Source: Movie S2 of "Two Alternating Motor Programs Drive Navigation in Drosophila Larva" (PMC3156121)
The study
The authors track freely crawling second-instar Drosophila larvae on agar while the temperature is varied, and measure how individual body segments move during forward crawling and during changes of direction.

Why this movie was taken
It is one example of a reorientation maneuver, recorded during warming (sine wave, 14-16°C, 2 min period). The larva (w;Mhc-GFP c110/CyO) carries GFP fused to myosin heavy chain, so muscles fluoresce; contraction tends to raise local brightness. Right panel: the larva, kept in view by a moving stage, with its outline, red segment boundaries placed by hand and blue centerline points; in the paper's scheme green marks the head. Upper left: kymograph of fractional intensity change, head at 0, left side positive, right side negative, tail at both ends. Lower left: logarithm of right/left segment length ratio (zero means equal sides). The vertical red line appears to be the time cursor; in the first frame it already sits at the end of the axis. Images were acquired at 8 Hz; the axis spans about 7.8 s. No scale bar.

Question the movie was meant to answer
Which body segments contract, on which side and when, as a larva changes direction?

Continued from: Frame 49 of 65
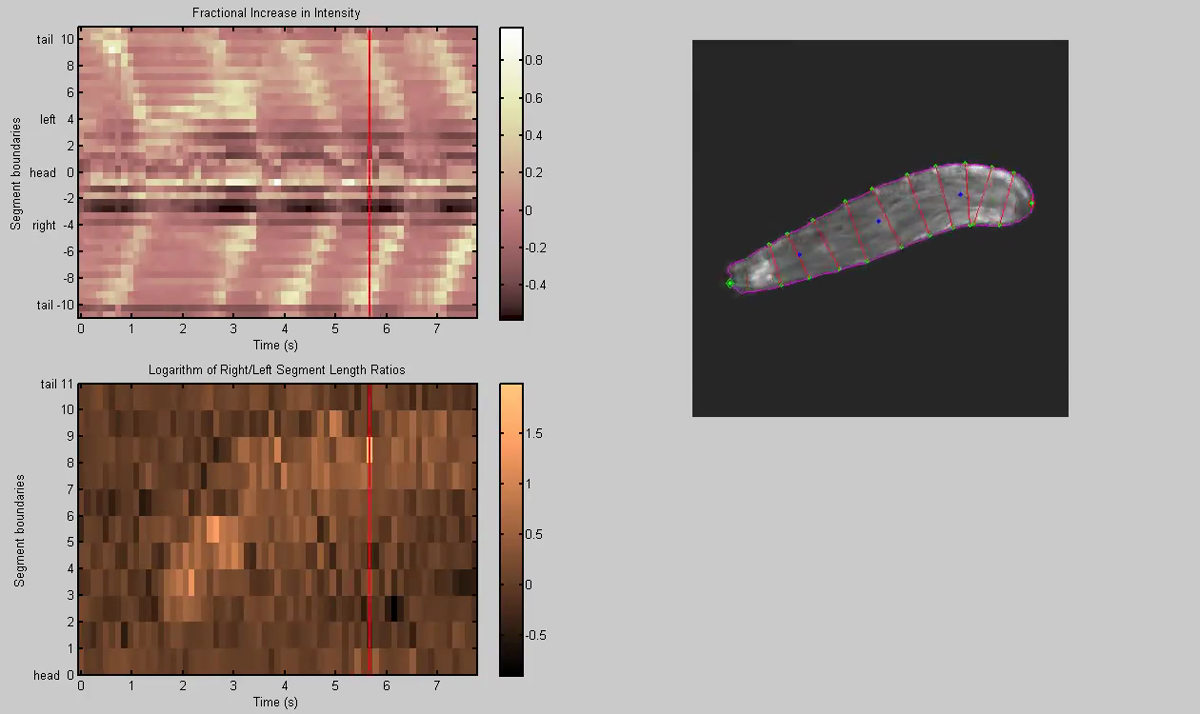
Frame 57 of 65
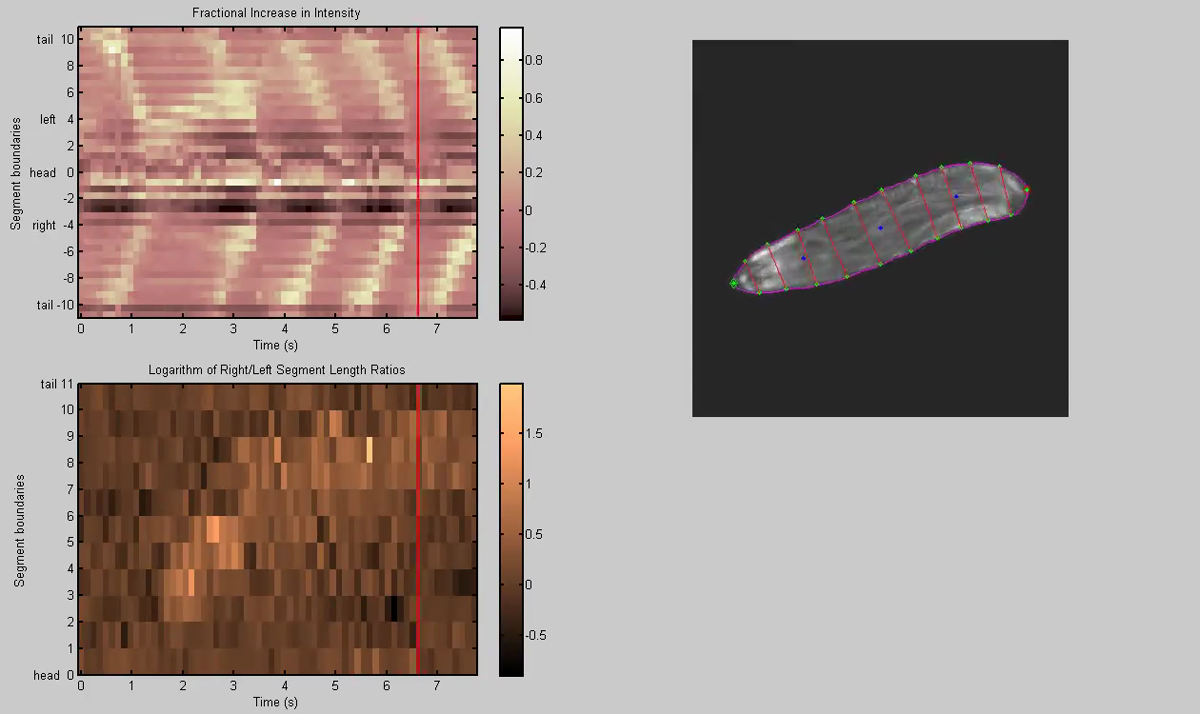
The larva carries another forward stride to its head, with its muscles briefly shortening more on the right, opposite to the turn. The contraction leaves the tail segments by about 5.8 s, reaches boundaries 4–6 at 6.0 s and leaves the head segments short and bright by 6.5 s. Behind it the middle segments lengthen and dim, and at 6.6 s the last segments begin to brighten, keeping the roughly 1.4 s rhythm.

As the wave crosses the front half, the right flank is the brighter one and the body takes a shallow S shape. The length ratio turns sharply negative between boundaries 2 and 3 at about 6.0–6.3 s. The asymmetry disappears as the wave reaches the head, and the heading barely changes, so this is not a second turn. It may be a small course correction or an uneven wave; roll and hand-placed boundaries could exaggerate it.

The old leftward curve has softened and persists only near the tail, as expected if the rear passively follows.

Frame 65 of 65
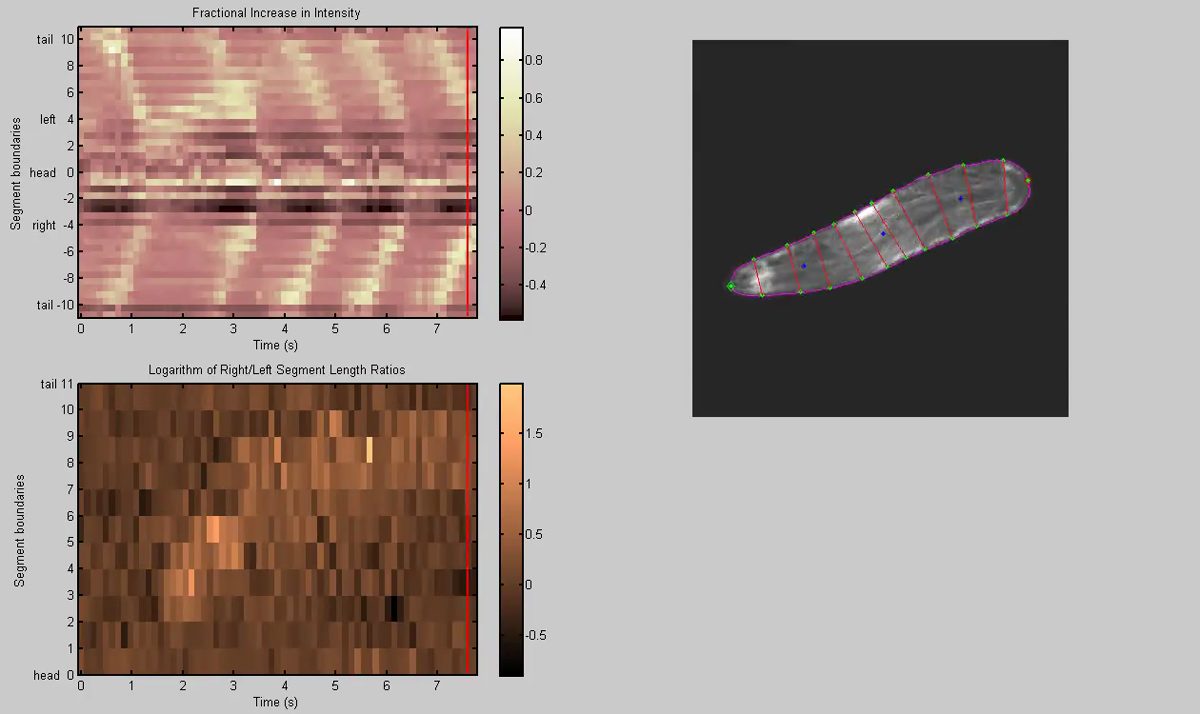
The larva carries one more forward stride from its tail into its anterior half, and most of the turn's remaining curve leaves the body. From 6.6 to about 7.1 s the tail segments shorten and are drawn forward while the head segments lengthen. The contraction passes boundaries 6–9 at about 7.25 s and lies around boundaries 4–7 at 7.6 s, strongest at 5–6, with long, dim segments behind it. The rear curve straightens as this wave crosses it, so tail segments probably rejoin the head's path by being pulled along it.

The wave first looks brighter on the left, inside the remaining curve, then clearly brighter on the right from mid-body forward. A slight right-shorter imbalance and a shallow S shape appear, but the heading hardly changes. This repeats the previous stride's bias, suggesting uneven muscle drive or persistent body roll rather than a new turn.

The opening image continues this stride: there the contraction has moved about one segment further forward, to boundaries 3–6, in the same body attitude. It is therefore the next and last time point of the record, about one 8 Hz step after this one.

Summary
The larva crawls by passing bilateral muscle contraction from tail to head, and turns by shortening one side of its anterior body. Segmental motor circuits are known to drive such waves; here only muscle brightness and body shape are measured. The opening image is the last time point of the record. From about 0.3 to 1.5 s the larva makes one nearly straight stride. The next tail wave is delayed, and between 1.5 and 1.8 s the head swings left by about 40° as left segments around boundaries 3–5 shorten. By about 2.3 s the head extends along the new heading and the bend passes to boundaries 4–6. A wave restarts at the tail at about 2.4 s, draws in the stretched right side at about 2.9–3.3 s, and reaches the head by 3.6 s. Strides then begin at about 3.75, 5.2 and 6.6 s, while the remaining curve passes tailward and has mostly gone by 7.6 s.

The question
Partly answered. During the turn, left anterior segments shorten first: boundaries 2–5 from about 1.6 to 2.2 s, then mainly 4–6 until about 3.1 s. Left brightness at 4–5 first fades with the wave, together with the right, then returns from about 1.8 s, and is held across 4–7 until about 3.4 s. Frames 17, 21 and 25 show the short, bright inner flank beside a stretched right flank. By frame 33 the restarted wave has crossed both sides; later asymmetry at boundaries 7–9 (frame 41) has only a modest left brightness and is probably passive. Where and when the sides differ is clear. Whether all inner shortening is active is not, because folding and body roll can also brighten muscle. An origin in anterior segments agrees with other work placing turn initiation in the thorax, with spread to the first abdominal segments (PMC4446794). One maneuver cannot show typical behaviour or an effect of warming.

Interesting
1. As the pre-turn wave ends, the left flank at boundaries 2–4 is brighter than the right. A turn might begin by holding one side of a wave while the other relaxes. But the previous stride ended with a similar left excess and no bend, so this alone does not predict the turn. Confidence is low. Test by aligning many strides, with and without turns, to wave phase, with bilateral calcium imaging of motor neurons.

2. Tail waves start about 2.1 s apart across the turn, against about 1.4 s afterwards, yet the new wave starts while the body is still bent. Two companion examples also lengthen the gap across a turn (roughly 3.3 s against 1.9, and 6.6 against 1.7). Turning may delay wave initiation without preventing propagation. Larvae are known to vary crawling frequency mostly through the interval between waves (PMC10409504). The timing is clear, its cause uncertain. Test by optogenetically imposing unilateral anterior contraction at different phases and timing the next wave.

3. Anterior segments are brighter on the left as strides end before the turn, but on the right as later strides end, and the front briefly shortens more on the right at 6.0–6.3 s. This could be stretch feedback, small counter-steering or a change in roll. Confidence is low. Test with three-dimensional imaging after left and right turns, with and without proprioceptor silencing.

